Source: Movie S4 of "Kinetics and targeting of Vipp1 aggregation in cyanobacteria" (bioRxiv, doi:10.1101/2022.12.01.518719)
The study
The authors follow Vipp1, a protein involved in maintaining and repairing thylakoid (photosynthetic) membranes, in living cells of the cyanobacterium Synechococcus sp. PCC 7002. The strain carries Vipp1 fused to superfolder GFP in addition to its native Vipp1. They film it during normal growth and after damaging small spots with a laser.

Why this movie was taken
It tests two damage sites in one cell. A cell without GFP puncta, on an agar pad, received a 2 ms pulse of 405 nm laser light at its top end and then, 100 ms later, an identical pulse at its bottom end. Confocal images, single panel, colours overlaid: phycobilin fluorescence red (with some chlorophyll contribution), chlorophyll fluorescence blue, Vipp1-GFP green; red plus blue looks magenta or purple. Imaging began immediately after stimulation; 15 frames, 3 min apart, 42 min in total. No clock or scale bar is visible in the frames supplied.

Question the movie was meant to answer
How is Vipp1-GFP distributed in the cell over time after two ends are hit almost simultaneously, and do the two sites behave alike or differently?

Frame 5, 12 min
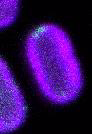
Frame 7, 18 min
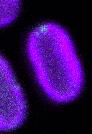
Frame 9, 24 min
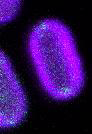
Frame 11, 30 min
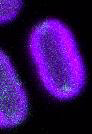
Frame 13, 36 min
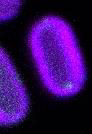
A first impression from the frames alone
Sequential Vipp1 response: the lower site grows while the upper patch shrinks, despite nearly simultaneous pulses. Seen: the upper Vipp1-GFP patch is strong by 3 min and fading by 18-24 min. The lower site is faint at 21 min, a clear cluster at 24 min and compact at 27 min, and it outlasts the upper patch. Pulses 100 ms apart cannot by themselves explain a lag of about 20 min, and diffusion across a bacterium takes seconds. Inference: Vipp1 released from the first site may be recaptured at the second, so the pool of assembly-competent Vipp1 would be limiting even though dispersed Vipp1-GFP remains visible. The dispersed form may need activation or priming before it can assemble. Slowly maturing or weaker damage at the lower end is an equally serious alternative. One cell, no tracking of subunits.

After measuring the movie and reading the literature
Second laser-damaged site recruits Vipp1 later
In one cyanobacterial cell laser-damaged at both ends almost at once, the membrane-repair protein Vipp1 gathered first at one end and later at the other, as the source paper already reports; the second site first showed a weak cluster at about 12 minutes, not 21, and where its protein came from is untested.

What cannot be tested comes first. This is 1 cell with one pulse order; there is no bottom-end-only control, replicate or tracking of subunits in any of the 4 movies. The cause of the delay, and the source of the protein at the second site, are therefore open.

The sequence itself is real, and it is the central message of the source paper's Fig. 3. Vipp1-GFP gathers at the upper laser site within 3 min, reaches about nine times the cell-body level at 6 min and falls to about three times by 42 min, while the lower site becomes prominent at 24 min and then exceeds it.

The timing needs correction. A search for the brightest spot anywhere outside the upper patch lands on the later lower site in 11 of 11 frames from 12 min onwards. At 12 min that spot is 3.05 times the cell median, against 1.50-1.76 in 13 of 13 unique frames of Movie S3, where the other end received 640 nm light. It weakens to 2.17 at 18 min, perhaps partly through focus, and then grows. Before 12 min there is no focus. The lag is about 9 min between first appearances, not about 20. The paper's Fig. 3C shows the early bump, but its text passes over it.

Did the lower site wait for release from the upper? Unresolved. By 12 min the upper patch stood at 0.82-0.99 of its 6-9 min level, depending on normalisation, and every interval spans 1.

Handoff is possible but not shown: the lower gain is 38-64% of the upper loss. For competition, a lone 405 nm patch in 1 S3 cell lost about 28% against about 80% here, and pigment bleach was nearly equal at the two ends. The bleach argument is weak, because S3's 640 nm end bleached equally and recruited nothing. Against a drained pool, the patches hold at most about 21% of the cell's green signal, with unknown autofluorescence; for it, the paper's Fig. 1 shows a sister cell depleted by a large spontaneous aggregate. Slowly maturing or unequal damage remains a serious rival.

The paper already states the order, the concurrent release, the limited second response and an unknown regulator, likening it to Ostwald ripening. Among other opened papers, Bryan 2014 (PMC4297356) shows stress-induced puncta without local damage, and a 2026 review cites the redistribution. None found repeats the two-site test. The finding is already in print, with one small qualification about onset.

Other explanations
1. Different or slowly maturing damage, each site on its own clock (about 0.38). For: 1 cell, with pulse order, pole and depth confounded; the lower focus is about 10 px from the edge, the upper 5 px. Against: matched bleach and recovery, a weak test because S3's 640 nm end bleaches like its 405 nm end (0.72 and 0.70) and recruits nothing.
2. Focus, drift or display scaling (about 0.1 for the main sequence). Against: steady sharpness, no saturation, opposite trends. May explain the 15-18 min dip.
3. Spontaneous punctum unrelated to the pulse (about 0.05). For: unstimulated cells make transient puncta. Against: within about 5 px of the lower bleach minimum, lasting from 12 to 42 min.
4. Diffuse Vipp1 needs priming before assembly. Could accompany 1 or competition; not separable here.

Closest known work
Nearest: source preprint 10.1101/2022.12.01.518719 (opened): same cell, finding and inference. Left as new: only the dating of the 12 min lower focus against controls, and the incomplete balance; both readable in its Fig. 3C data.
PMC4297356 (opened): stress moves dispersed Vipp1-GFP into mostly stable puncta; no local damage, no two sites.
PMC13051332 (opened): cites Gates 2022 for redistribution to induced damage; passages read do not discuss two sites.
PMC9950537 (opened; no match for Gates, laser or puncta).
Abstracts only: PMC7350238 (IM30 and proton leakage in vitro); PMC4728132 and PMC8116050 (competition between yeast polarity clusters, no wounds); PMC11919738 (Vipp1 spirals and rings in vitro).

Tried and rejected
Repeated S4 frames (none; one in S3). Saturation or focus loss as cause of the sequence. Unequal pigment bleach (not seen, but bleach is not a valid measure of the relevant damage). One-to-one transfer (lower gain 38-64% of upper loss). Lower-site enrichment at 0-9 min (no focus above its runner-up). A secure order of nucleation before release (intervals span 1). A claim that the paper's 'almost all Vipp1' is wrong was not made, since autofluorescence is unknown.

